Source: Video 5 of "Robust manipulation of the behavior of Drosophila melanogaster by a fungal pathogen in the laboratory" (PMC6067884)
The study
The authors work with an isolate of the fungus Entomophthora muscae ('Berkeley') collected from wild Drosophila. They expose laboratory Drosophila melanogaster to it and describe the infection with time-lapse and high-speed imaging, activity recording, histology and RNA sequencing.

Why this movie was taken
It is part of the basic description of what happens to flies after the fungus has killed them. Three dead adult wild-type (CantonS) flies, all killed by E. muscae 'Berkeley', sit on a cotton plug at ambient temperature and humidity. It is a single colour view, apparently from a USB digital microscope; there is no stain or fluorescent marker, so colours are those of the flies, cotton and lighting. The caption says one image was taken every minute for about 24 h, played at 10 fps. The clock at top right gives time since the light-dark transition (lights off); the usable frames run from 02:18 h to 23:18 h. No scale bar is given.

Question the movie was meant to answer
What changes, if any, can be seen on and around the cadavers in the hours after the light-dark transition, when do they occur, and do the three cadavers behave alike?

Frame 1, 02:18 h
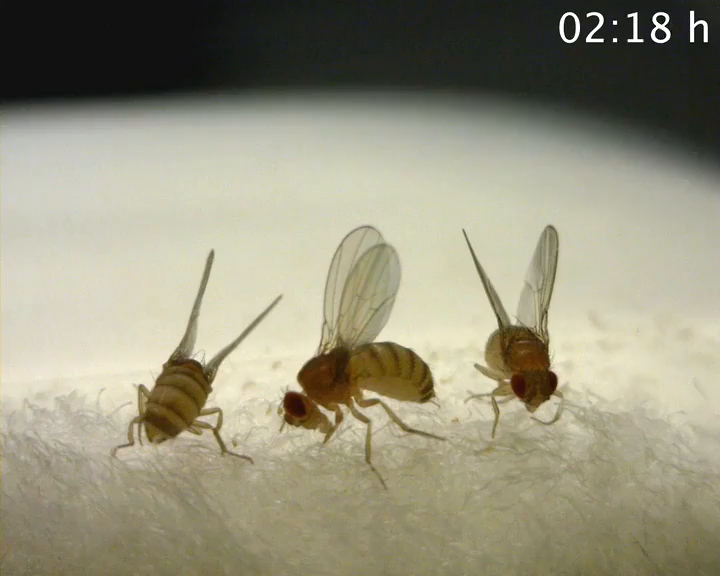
Three dead flies are now the food store and launching platform for Entomophthora muscae. In other work on this fungus, it grows in the hemolymph as wall-less cells, consumes fat body and then other organs, and kills around lights-off. Before death the fly climbs, extends a proboscis that becomes glued down, and raises its wings, clearing the dorsal abdomen. Fungal cells then form conidiophores that push through the soft intersegmental membranes, and turgor fires a sticky conidium from each tip toward new hosts. The movie tests whether and when this happens here, and whether the three cadavers keep the same schedule.

At 02:18 h the fungus is still hidden inside. All three cadavers hold their wings up and away from the abdomen, the characteristic death pose, and the side-on fly's lowered head brings its mouthparts to the cotton, though attachment cannot be confirmed. The visible abdomens are rounded, pale and cream between the dark tergite bands, probably because fungal cells fill them, although a well-fed fly could look similar. No fungal growth breaks the smooth cuticle between segments, and the wings are clear, with no evident halo of conidia on the cotton. Conidiophore emergence and discharge have therefore not visibly begun.

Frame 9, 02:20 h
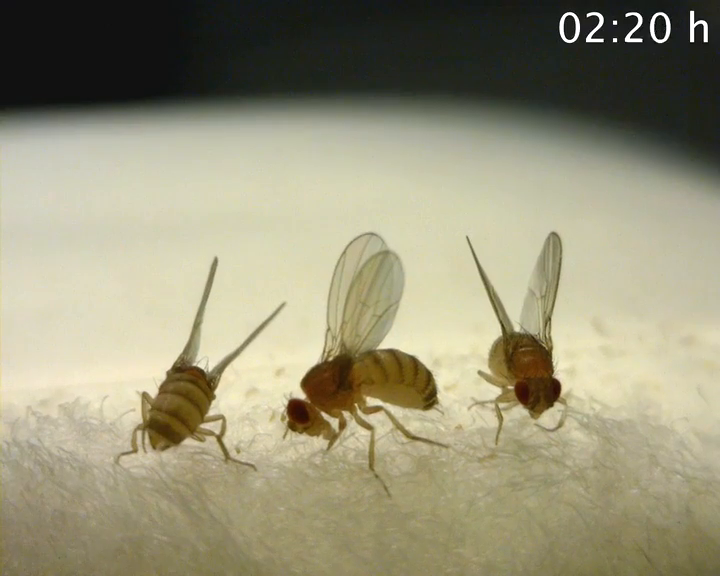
The fungus stays inside all three cadavers over these two minutes, with no visible step toward sporulation. The membranes between the abdominal segments remain smooth, the wings stay clear and no conidia have collected on the cotton. The flies and the cotton move together by the same small amount, so this is a shift of the view and not a twitch or a change in posture. Wings, legs and abdomens keep their positions relative to one another, as expected of dead flies, although two minutes cannot show whether the raised-wing pose is fully fixed.

The lack of change says little about activity inside. Conidiophores grow out by hyphal tip extension, which probably takes hours to become visible at this magnification, so fungal cells could already be pressing against the membranes from within. So far the three cadavers match: all are still before visible emergence.

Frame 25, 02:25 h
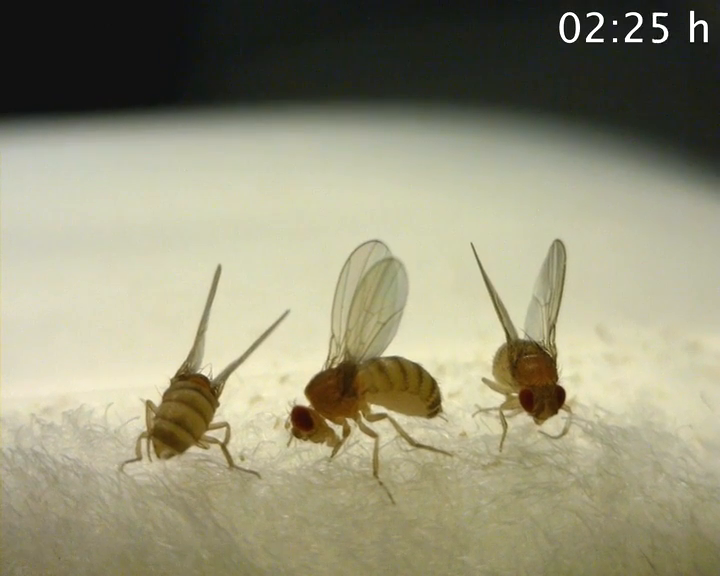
The fungus remains inside all three cadavers, and five more minutes bring no visible step toward sporulation. The membranes between the abdominal plates are still smooth on the side-on fly and on the one facing away, the wings are clear, and no conidia lie on the cotton around the bodies. The third fly faces forward and hides most of its abdomen, so early emergence would be harder to see there. Flies and cotton again shift together, which is drift of the view and not movement by the flies.

The abdomens neither swell further nor sag. Over so short a time this cannot separate a fungus that is still consuming tissue from one already building conidiophores against the inner cuticle, since either would probably leave the outline unchanged. The three cadavers therefore still match, with emergence yet to come if it happens at all.

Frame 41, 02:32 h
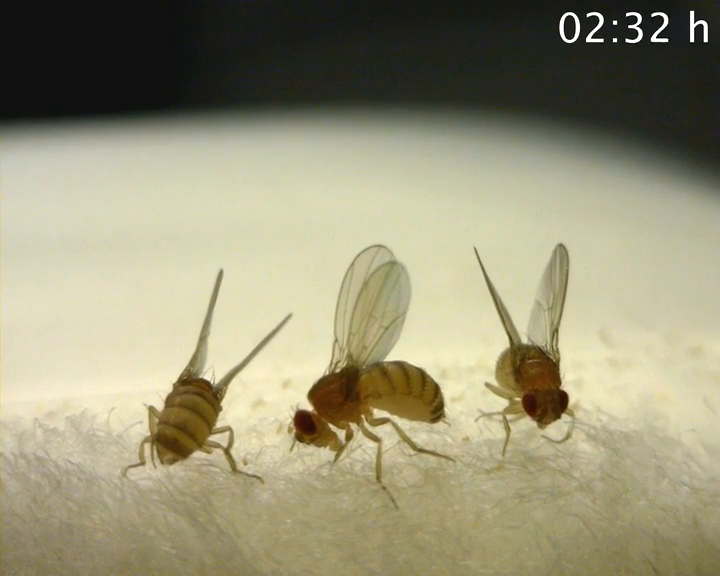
The fungus stays enclosed in all three cadavers through these seven minutes, and sporulation has not visibly started. On the side-on fly and the one facing away, the cuticle between the tergites keeps a clean edge, with no pale ridge of conidiophores, and the wing membranes remain clear enough to show their veins. Each fly keeps its wing angle, leg stance and abdominal outline while the whole scene drifts slightly, so none of the bodies is moving, sagging or shrinking.

The steady outline suggests that the abdomens are not losing water fast enough to collapse. That matters because, in other entomophthoralean fungi, conidiophores depend on water for turgor, both to push out through the cuticle and to fire conidia. Fungal cells are probably still consuming tissue or organising beneath the cuticle, but this view cannot show which. The cadavers still match, with the forward-facing fly's abdomen mostly hidden.

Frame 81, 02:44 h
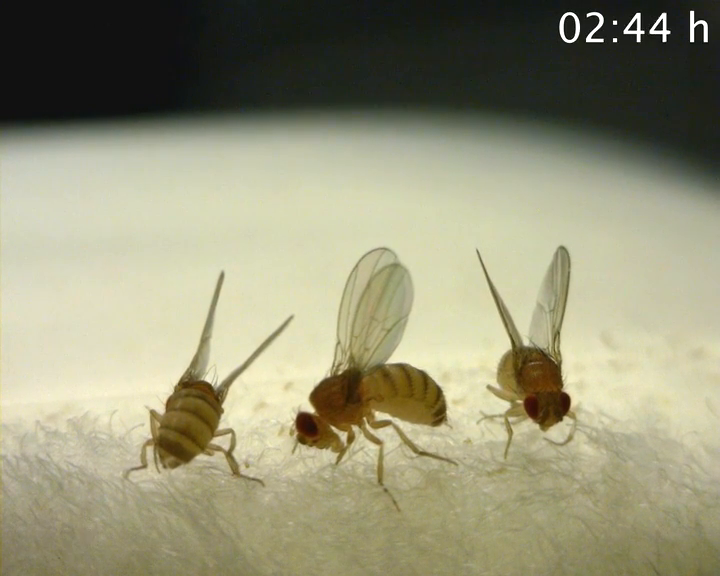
The fungus remains enclosed in all three cadavers for another twelve minutes, and nothing visibly moves toward sporulation. The intersegmental membranes on the side-on fly and on the one facing away are still flush with the tergites, the dark bands keep their spacing, and the wings still show clear veins with no dusting of conidia. The shared drift of flies and cotton continues, but the facing-away fly also shows a slight change of its own: a reddish part of its forebody starts to show beside the front of its abdomen. Its forebody is probably settling or turning a little, since the other two flies show no such change.

The constant band spacing adds one point: the abdomens are not measurably stretching. If conidiophores were already pushing hard against the membranes, the tergites would probably be forced apart and pale bulges would appear between them. Any outward growth is therefore either not yet under way or too slight to resolve here, and fungal cells may still be feeding or organising beneath the cuticle. The three cadavers continue to match in sporulation, although the forward-facing fly's mostly hidden abdomen makes that comparison weaker.

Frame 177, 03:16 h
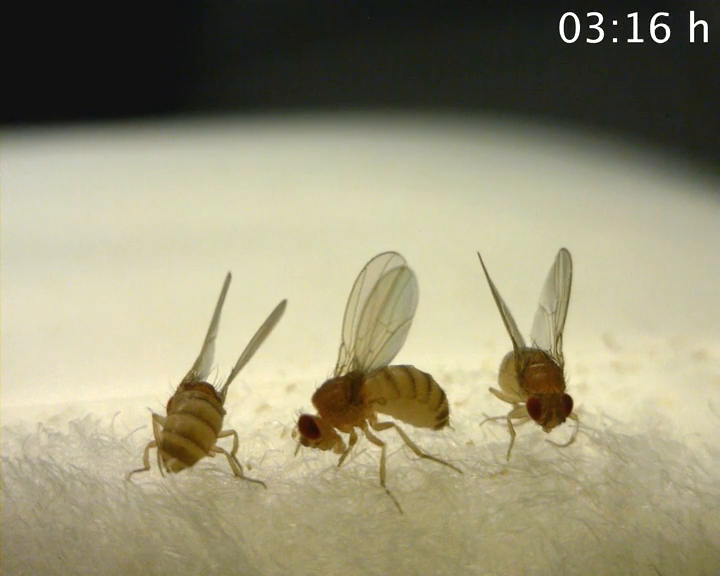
The facing-away cadaver is still changing posture, while the fungus remains enclosed in all three. Over half an hour its wings draw closer together: the one held out lower swings upward gradually and turns more of its blade into view, beyond what the shared drift explains. The reddish part of its forebody beside the abdomen also becomes plainer, so its forebody as well as its wings is shifting. The side-on fly's taller wing tilts rearward by only a few degrees, and the forward-facing fly's wings hold still.

In other work on this fungus, wing raising before death usually takes only about 15 minutes (PMC8588673). This slow movement, with the legs still planted, is therefore probably passive: flight muscle or the wing hinge may be stiffening or drying, or internal fungal growth may be shifting the thoracic plates. A late end to wing raising cannot be excluded.

The visible abdomens stay full, with no clear conidiophore ridges between tergites, and the wings remain free of a conidial dusting. The cadavers now differ slightly in posture, but not yet in visible sporulation.

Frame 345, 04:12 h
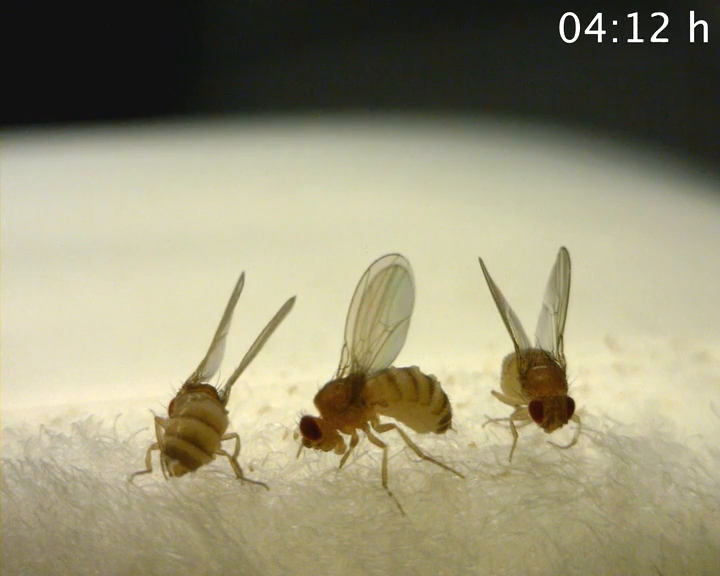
The fungus is now beginning to push out through the side-on cadaver's back, the first visible step toward sporulation. Its dorsal abdominal outline, smooth at 03:16 h, develops low pale bulges between the dark bands from about 03:45 h. By 04:12 h these give a scalloped edge, clearest toward the rear. Bundled conidiophores are probably stretching or breaching the soft intersegmental membranes while the stiffer tergites resist. Drying would more likely make the membranes sink, although individual conidiophores cannot be resolved. The facing-away fly's bands also look more sharply set off by pale tissue, perhaps an early sign of the same process; the forward-facing fly's abdomen remains mostly hidden.

Wing movement is no longer confined to one cadaver: the side-on fly's two wings close into near-complete overlap, and the facing-away fly's wings keep turning. Drying or internal pressure on the thorax could cause this. The wings remain clear, so conidial discharge is not yet evident.

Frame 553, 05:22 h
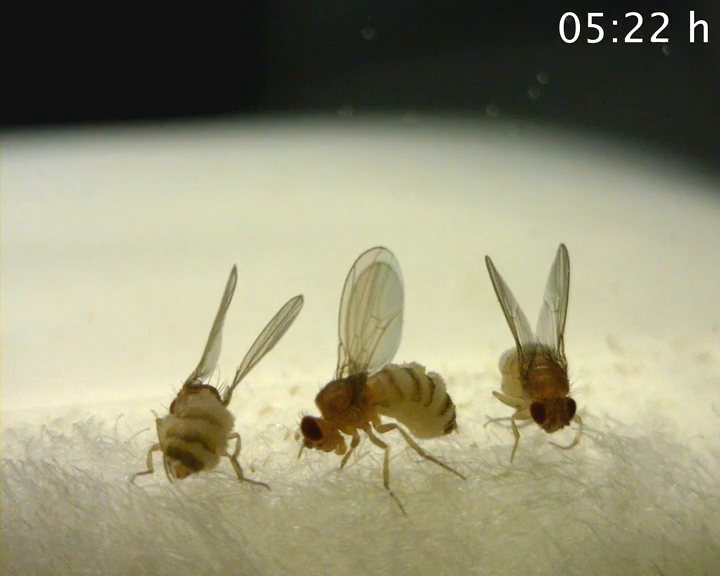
The fungus is now growing out of all three cadavers, and the first conidia are probably being fired. On the side-on fly, pale bulges between the tergites thicken steadily into ridges with rough, crusted edges, as expected of packed conidiophores that have broken through the intersegmental membranes; the stiff tergites remain as sunken dark bands. The facing-away fly's pale bands widen and bulge at the flank, and the exposed edge of the forward-facing fly's abdomen turns paler and fuller. The three therefore emerge within about an hour of each other, with the side-on fly visibly first.

One small out-of-focus spot appears against the dark background by 04:59 h, and several by 05:22 h. Earlier spots stay put as new ones join, which suits sticky conidia hitting a clear surface, though condensation is possible.

The facing-away fly's wings now spread apart, reversing their earlier closing, and the side-on fly's tilt headward. Swelling at the abdomen's base may be pushing on them.

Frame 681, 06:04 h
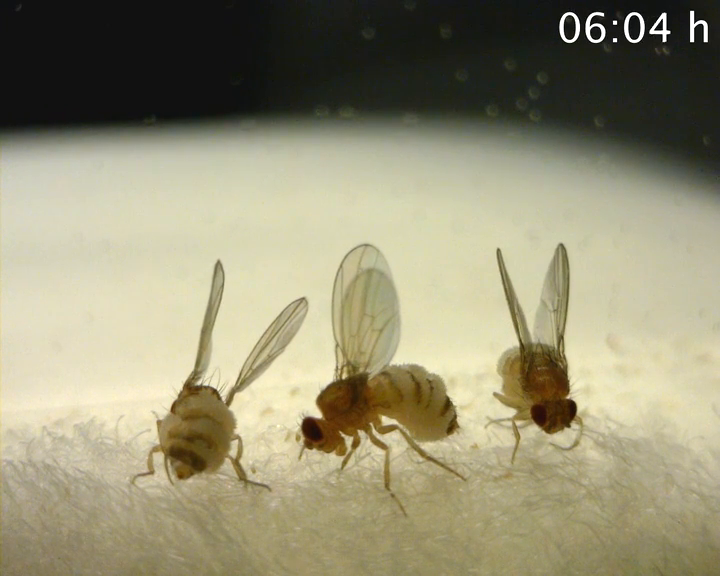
The fungus is spreading its conidiophore layer over the abdomens, and conidial discharge is probably continuing at a higher output. On the side-on fly the separate ridges broaden toward one another, so the back becomes a more even, granular surface and the tergites show only as narrow, broken dark strips. The facing-away fly catches up: pale tissue widens between its bands and the flank turns rough. The forward-facing fly's exposed flank also looks rougher, though most of its abdomen is still hidden.

The out-of-focus spots roughly double or more. Earlier ones hold their places and size while new ones join, which favours stuck conidia over condensation droplets, which would tend to grow and merge. Which cadaver fired them cannot be told, and the wings still look clear.

Wings keep shifting slowly: the facing-away fly's spread further, the side-on fly's tilt headward, and the forward-facing fly's draw together. These differing directions suggest local mechanical forces in each body, probably drying or fungal swelling.

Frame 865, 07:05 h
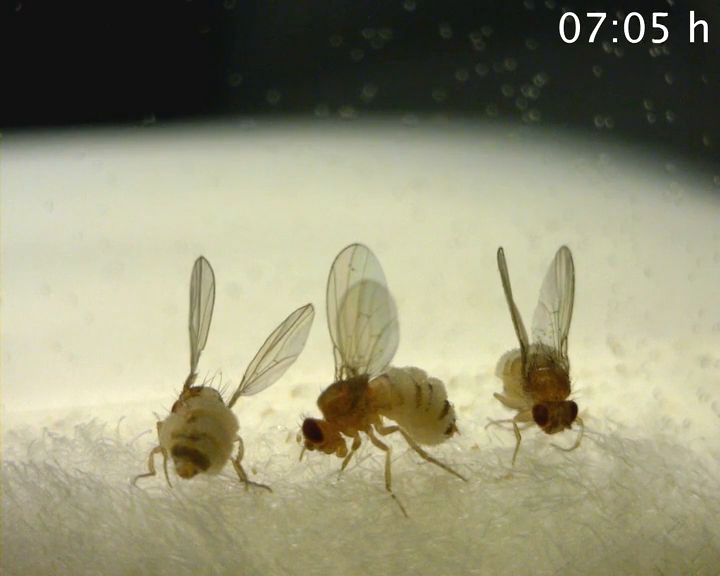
The fungus is now discharging conidia at a sustained, probably rising rate. The out-of-focus spots more than double within the hour, with older ones staying in place as new ones join. Small specks also appear on the side-on fly's wing from about 06:35 h and dot one of the forward-facing fly's wings by 07:05 h. These are probably the first conidia caught on the wings, which until now looked clear; single conidia cannot be identified at this scale.

The conidiophore layer keeps thickening. On the side-on fly it swells into broad lobes that reduce the tergites to short dark strips, and on the facing-away fly pale growth covers more of the forward bands, leaving the rearmost band darkest. Continued growth alongside discharge suggests new conidiophores are still maturing, so firing is spread over hours.

The facing-away fly's wings rotate to show more blade, and the side-on fly's two wings slide out of overlap, probably driven by swelling or drying.

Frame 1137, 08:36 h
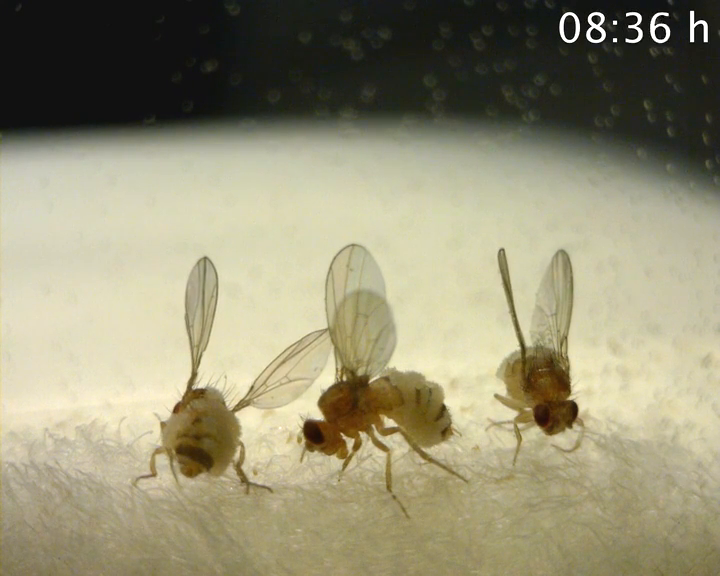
The fungus keeps discharging conidia while its conidiophore layer matures on all three cadavers, but probably past its peak. Out-of-focus spots still accumulate without old ones clearing, yet after about 07:30 h they join at well under half the rate of the previous hour, although crowding may hide some. New ones now also reach the sparse area above the facing-away fly, so that cadaver may be contributing, though no conidium can be traced to its source. A few specks appear on this fly's lower wing after about 08:00 h, probably conidia caught close to home.

On the side-on fly the pale lobes become coarser and more ragged along the back, breaking up the remaining dark bands; the facing-away fly's flanks turn fuzzy, with its rear band still exposed. Its forward-facing neighbour changes less visibly. The side-on abdomen is also drawing in at its rear and along its back, so it has started to lose volume, perhaps as the fungus moves its contents outward into conidia, or from drying.

The facing-away fly's lower wing sinks steadily and turns its blade broadside until it meets the neighbour's wing in this view. The gradual drop favours a passively yielding hinge over muscle action.

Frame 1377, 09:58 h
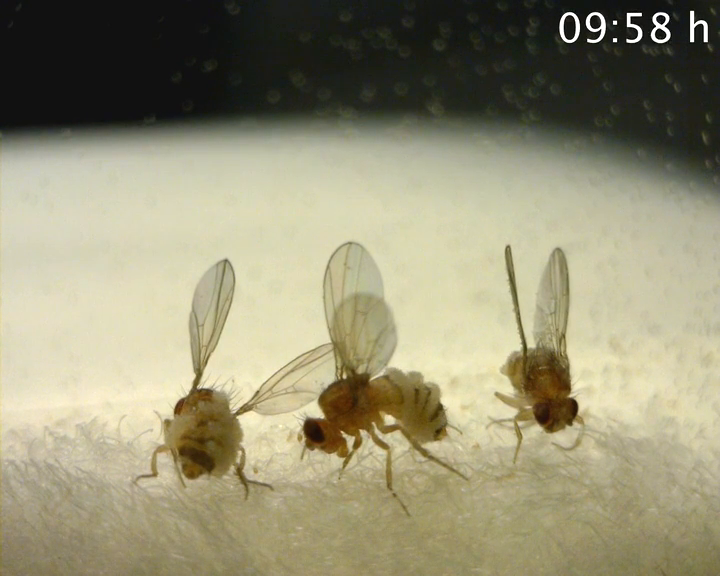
The fungus is probably now drawing down its stores inside the cadavers faster than new growth replaces them. On the side-on fly the abdomen shortens slightly and the conidiophore layer, fairly continuous before, separates into knobbly lobes with dark tergite strips sunk between them. On the facing-away fly, forward bands that pale growth had veiled gradually show again, and the forward-facing fly's exposed abdomen looks smaller and lumpier. As cytoplasm moves into conidiophores and leaves as conidia, the body wall would cave in beneath the stiff plates; water loss could add to this.

Discharge continues at a reduced rate: the out-of-focus spots persist and gain at least five clear newcomers, mostly between about 09:10 and 09:45 h, although crowding makes counting unreliable. Each newcomer appears at full size and then stays put, as expected of a conidium that strikes and sticks, whereas a condensing droplet would grow. Specks now roughen the forward-facing fly's edge-on wing, suggesting that some conidia still land nearby.

The facing-away fly's upper wing leans toward its neighbour and turns to show more blade while its lower wing sinks further, consistent with continued passive deformation of the thorax and hinges.

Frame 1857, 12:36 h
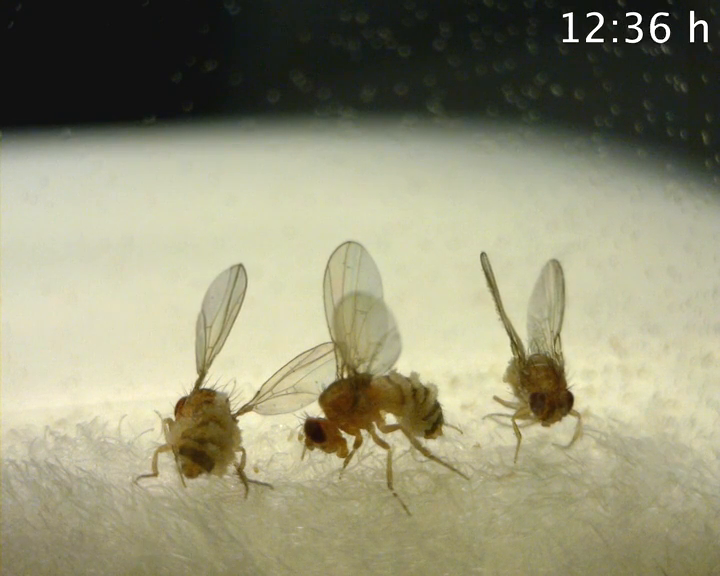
The fungus is probably running down: its conidiophore layer now shrinks on all three cadavers as the abdomens empty and dry. The side-on fly's abdomen becomes shorter and shallower, its pale lobes dwindle to small ragged knobs, and dark tergites re-emerge as continuous bands. The facing-away fly's bands also clear, while its cream flanks turn duller and crumbly, and the forward-facing fly's exposed abdomen shrinks to a brownish clump. Emptied conidiophores that lose turgor would collapse like this, although drying alone could contribute.

Discharge has dropped to a trickle but not stopped. Two spots clearly join the out-of-focus field, near 11:40 and 12:15 h, each appearing at full size, and a fainter one probably joined near 10:20 h. They could be late primary conidia from the abdomens, or secondary conidia fired by primaries that missed a host; this view cannot tell them apart.

Drying probably also distorts the fly skeletons. From about 11:10 h the forward-facing fly's head and thorax turn, its face lifts and its edge-on wing tips outward. Head and wings moving together suggest that the whole thorax is warping, not one hinge. The facing-away fly's upper wing leans slightly further, but its lower wing has nearly stopped sinking, and the side-on fly's wings barely move.

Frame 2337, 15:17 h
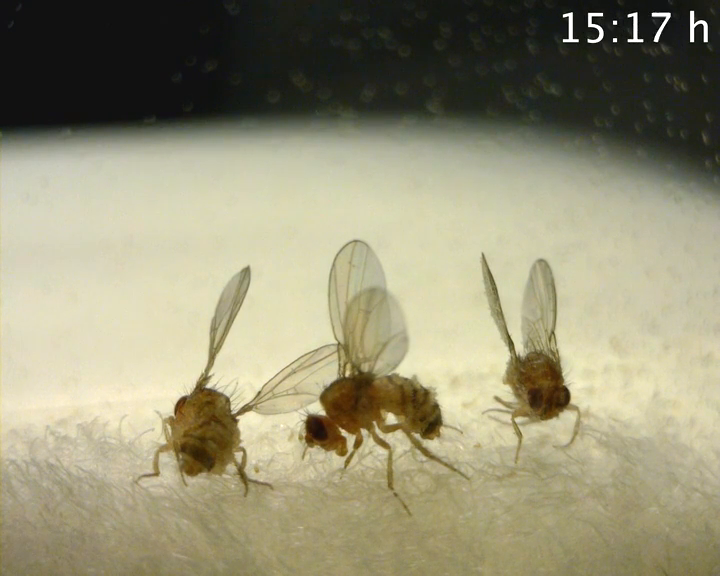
The fungus is now probably almost spent in all three cadavers, leaving mostly drying husks. On the facing-away fly, the cream flanks recede and the abdomen narrows to a dull brown, with its plates crowding together. The side-on fly's abdomen also shrinks and browns, and its pale knobs dwindle to a thin, ragged crest. The pale clump beside the forward-facing fly's thorax shrinks to a small brownish remnant. Collapsed conidiophores and lost water would both do this: dense, light-scattering fungal cytoplasm probably gave the earlier cream colour, so its loss would let the brown cuticle show.

The out-of-focus spots stay in place without clear additions, so discharge has probably nearly ceased, though late conidia could be missed in the crowding.

The forward-facing fly's head, thorax and wings finish turning by about 13:15 h and then hold still, as if its thorax has set. Elsewhere wings still turn gradually: the facing-away fly's upper wing rotates toward edge-on, reversing its earlier turn, and the side-on fly's rear wing slides backward. Drying hinges and a shrinking thorax could explain these differing directions and times.

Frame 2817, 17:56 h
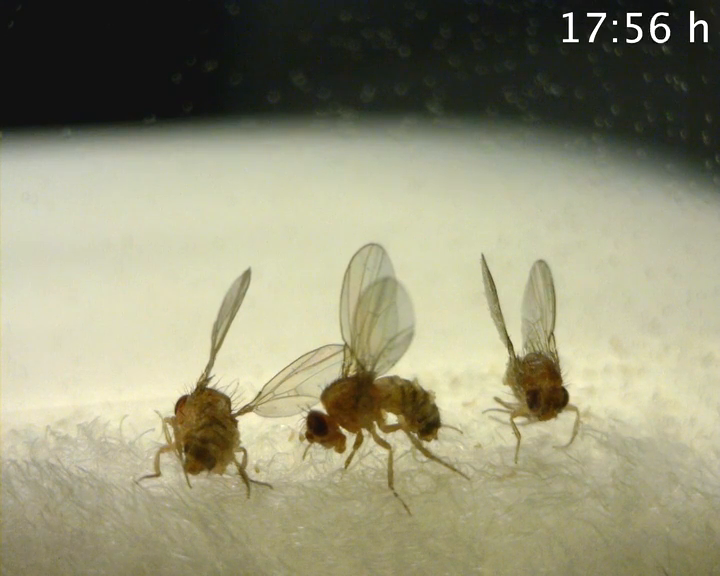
The cadavers are now mostly drying, and fungal collapse is slowing as little active material seems to remain. On the side-on fly, the pale crest of spent conidiophores thins to scattered crumbs and the abdomen darkens and shrinks slightly. The facing-away fly's abdomen also browns and shrivels a little, while the forward-facing fly barely changes. Losing the last fungal cytoplasm and losing water would look alike here, so their shares cannot be separated. The out-of-focus spots hold their places with no convincing additions, which suggests that discharge has nearly or fully stopped in all three.

The clearest movement is in the side-on fly's forebody. Both wings swing rearward, reversing their earlier headward tilt, and faster after about 16:37 h; over the same hours the head tips upward toward the thorax and the mouthparts rise from the cotton, while the legs stay planted. If swelling at the abdomen's base pushed the wings headward earlier, its collapse could let them fall back, but a moving head points to drying and warping of the thorax and neck as well. If the proboscis was glued down, its hold is yielding. The facing-away fly's upper wing turns slightly further edge-on.

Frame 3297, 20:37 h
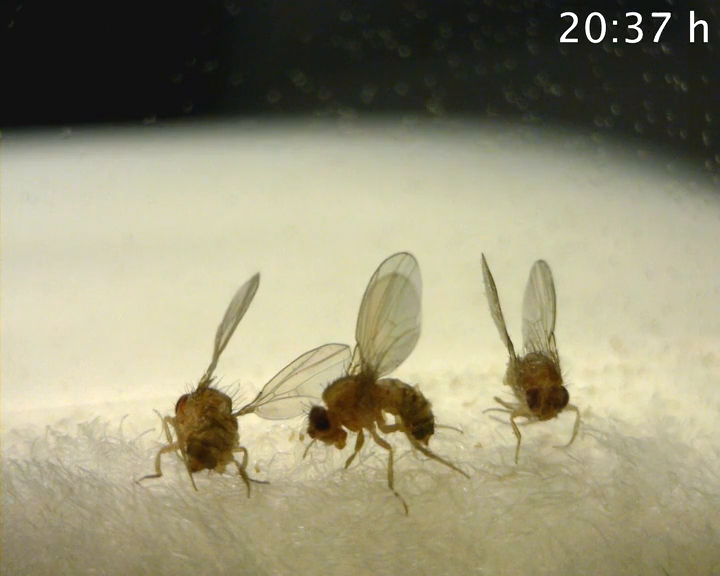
The cadavers are still drying, and the fungus shows no sign of renewed growth. The side-on fly's abdomen shrinks faster than in the preceding hours, losing about a quarter of its upper side-view area as it shortens and curls under; it also sheds most of its remaining pale crumbs, leaving a darker, smoother back. The facing-away fly's abdomen changes little further and the forward-facing fly hardly at all. With the conidiophore layer nearly gone from view, water loss probably now outweighs fungal emptying. The out-of-focus spots keep their places with no convincing additions, so any remaining discharge must be slight.

The side-on fly's head keeps tipping upward until about 19:25 h and then holds, while its taller wing gradually swings rearward across its partner, which moves much less, until the two nearly overlap. Movement of the head and such unequal movement of the wings weaken my suggestion that a collapsing abdomen base lets both wings fall back: drying at each hinge, or uneven warping of the thorax, now seems likelier. The facing-away fly's upper wing leans slightly further toward its neighbour, while its lower wing stays nearly still, again showing that wings on one body deform independently.

